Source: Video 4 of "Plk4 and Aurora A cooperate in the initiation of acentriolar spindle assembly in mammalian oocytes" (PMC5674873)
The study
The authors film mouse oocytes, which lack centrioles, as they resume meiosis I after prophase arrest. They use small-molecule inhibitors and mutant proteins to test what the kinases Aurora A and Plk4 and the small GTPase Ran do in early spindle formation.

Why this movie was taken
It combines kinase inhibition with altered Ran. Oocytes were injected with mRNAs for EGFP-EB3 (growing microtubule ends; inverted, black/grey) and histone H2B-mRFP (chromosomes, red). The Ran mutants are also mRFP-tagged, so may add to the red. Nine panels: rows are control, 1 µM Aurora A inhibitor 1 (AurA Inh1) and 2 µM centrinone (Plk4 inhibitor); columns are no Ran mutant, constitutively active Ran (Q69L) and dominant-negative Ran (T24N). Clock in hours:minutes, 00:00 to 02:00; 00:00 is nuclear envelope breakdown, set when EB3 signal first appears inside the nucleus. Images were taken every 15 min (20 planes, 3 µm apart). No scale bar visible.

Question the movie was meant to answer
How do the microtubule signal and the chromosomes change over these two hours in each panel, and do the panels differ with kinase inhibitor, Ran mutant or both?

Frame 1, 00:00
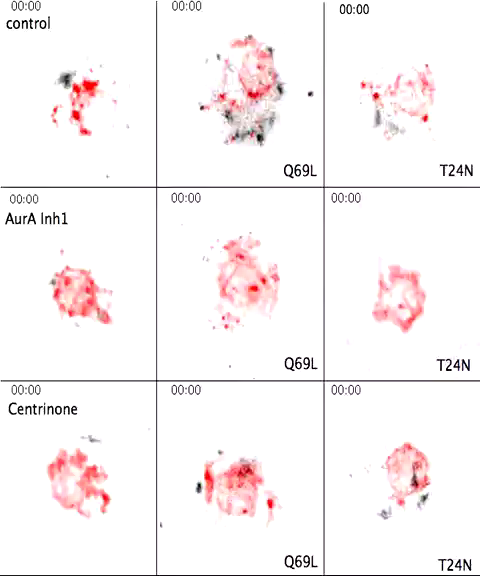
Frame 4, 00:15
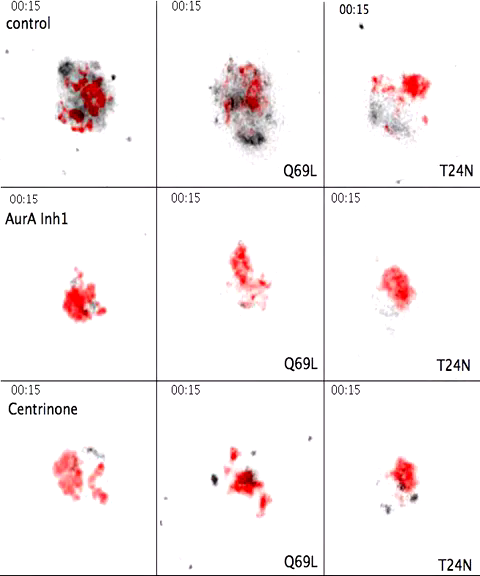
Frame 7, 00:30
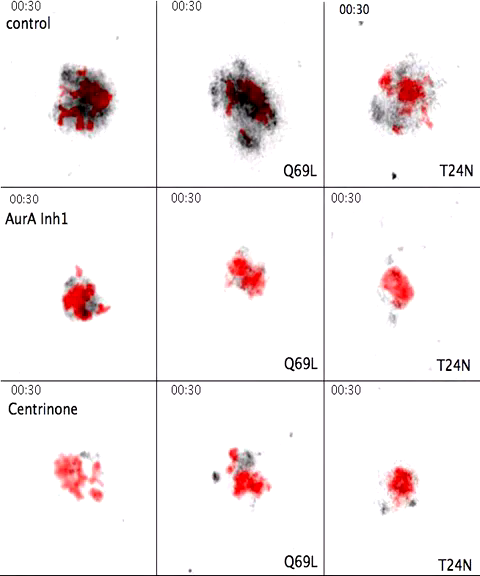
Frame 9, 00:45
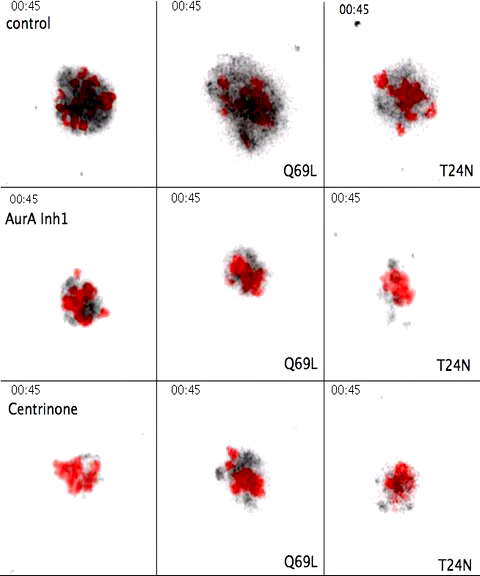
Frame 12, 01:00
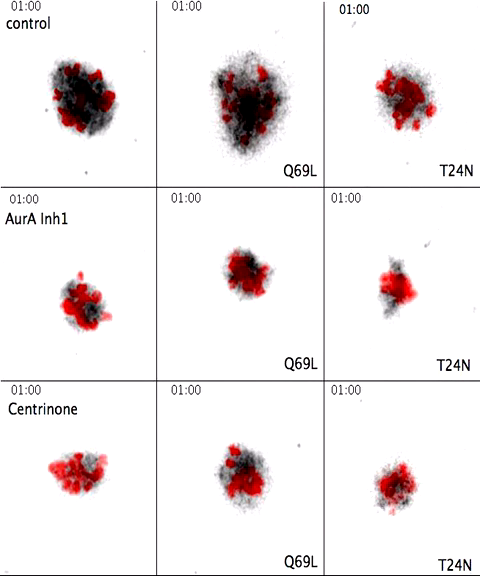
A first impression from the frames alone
With Plk4 inhibited, peripheral EB3 foci fade before chromatin-associated assembly begins, suggesting two separate microtubule sources. Seen: at 00:00-00:30 the small EB3 foci and arc lie beside the chromatin. By 00:45 almost no EB3 remains while the chromatin gathers. From 01:00 EB3 reappears within the chromatin and grows into a central core by 01:45-02:00. With Q69L, the dense outlying focus beside the chromatin likewise dwindles by 00:30-00:45 as new patches arise at the chromatin. Known: mouse oocytes use both MTOCs and RanGTP-dependent assembly near chromatin. Inference: assembly may not be one slowed process. Plk4-deficient MTOC foci may be a dead end, followed by a later pathway that starts only after chromatin compacts. The control would hide this handover because its two sources overlap in time. Foci moving inward or leaving the imaged volume could look similar.

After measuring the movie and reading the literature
Early microtubule foci linger; no clear gap
In three filmed mouse egg cells with the kinase Plk4 blocked, most early microtubule patches beside the chromosomes weakened somewhat but were still there when signal rose at the chromosomes, so the film does not show one source dying before another begins.

First, the limits. Whether early foci seed the spindle cannot be tested here: no MTOC marker, 15-min steps, one oocyte per condition. What can be tested is the claimed sequence, foci fading and EB3 nearly vanishing before chromatin-associated assembly starts.

That sequence is not what the pixels show. The overlay prints weak black EB3 over saturated red on a white-clipped background. Reading EB3 from the red channel reveals the arc and a chromatin network together at 00:45. In the centrinone panel totals at 00:00 to 01:00 are 29.5, 37.2, 27.4, 94.0, 442.8. The supposed low point exceeds all earlier values, as it does in 3 of 3 centrinone panels. Of five off-chromatin foci followed in those panels, four are still distinct at 00:45. The arc nears the chromatin, from 16.8 to 3.7 px, and its site is then inside a continuous mass.

Several measurements go the other way. Before the rise, totals dip 26% in the centrinone panel and 28-38% with T24N. The arc loses about 30% from its peak. One of five foci, the smaller one in Q69L, disappears by 00:45, and a T24N patch on chromatin falls from 126 to 47 before being lost in the mass. So foci do weaken; they do not generally vanish first.

Elsewhere, Video 1's centrinone cell rises without a dip (19.6, 59.5, 396.6, 901.1); its near focus weakens but remains at 00:30, after chromatin signal began. The other two movies lack this condition.

The paper then largely explains the case. Fig. S2B appears to be this same oocyte in grey-scale EB3: arc at every time to 0:45, faint scattered signal at 0:15-0:30, both clear at 0:45. Fig. 6C shows a focus and faint signal at 0:15, then a mesh at 0:30. Fig. 1B is the least favourable to me: the rod fades, though it is visible at 0:45. In Fig. 2B a mass forms with no obvious early focus in the stills, so visible foci may not be required. Fixed-cell counts find no significant MTOC loss with centrinone. The text already describes cytoplasmic and chromosomal microtubules together in the first 30-45 min, with Ran as an amplifier.

Conclusion: in these few cells, overlapping weak foci and delayed chromatin-region growth, about 85%. Strict dead-end handover, about 10%. Two overlapping sources remain possible, but that is the paper's own framework. The gap that made the observation interesting is mostly a display effect, and nothing new is established.

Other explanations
(1) Display effect as the reason the reader saw 'almost no EB3' at 00:45: about 90%; supported by red-channel view and S2B. Compatible with the best explanation.
(2) Foci are a dead end and a separate chromatin source follows: about 10%. For: dips in 2 of 3 panels, partial weakening, Fig. 1B, Fig. 2B, chromatin peaks away from the arc at 00:45 ((87,478), (99,479)). Against: 4 of 5 foci persist into the rise, Video 1 has no dip, S2B. A weaker form, two overlapping sources, is not excluded and is the paper's framework.
(3) Foci move in and feed the core: plausible, not shown; about 50% for at least a contribution. Approach is seen for the arc, but identity after 00:45 is lost.
(4) Focus loss or bleaching: about 3% as cause of the weakening; 20 planes at 3 µm; totals rise later.
(5) Compaction as trigger: not testable.

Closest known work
Nearest opened: PMC5674873 (source). Same data, delay, two microtubule locations, Ran as separate amplifier; no sequential handover claimed. Left as new: nothing established.
PMC3898710 (opened, passages): mouse embryo; Plk4-bearing MTOCs gather near chromosomes and Plk4 loss weakens growth there; differs: embryo mitosis, monoasters.
PMC4501430 (opened, passages): oocytes expressing BicD2-CT nucleate first only near unfragmented MTOCs, then recover normal timing; differs: no Plk4 inhibition.
PMC2556383 and PMC6168266: abstracts only; Ran target TPX2 in meiosis I, and Plk4 overexpression accelerating assembly.

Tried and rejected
Judging the overlay by eye (red hides EB3). Convex-hull inside/outside split (hull swallows the arc). First script failed. Floors 0, 8, 15, 30 on the centrinone panel and 15, 30 on all three agree on the 00:45 rise. Video 1 totals first held a constant artefact (about 412); rerun in a crop without it. My earlier draft called the Q69L panel wholly persistent and omitted the T24N decline; a check added both. Literature searches 30-34 gave no closer paper; this is limited to the open collection.

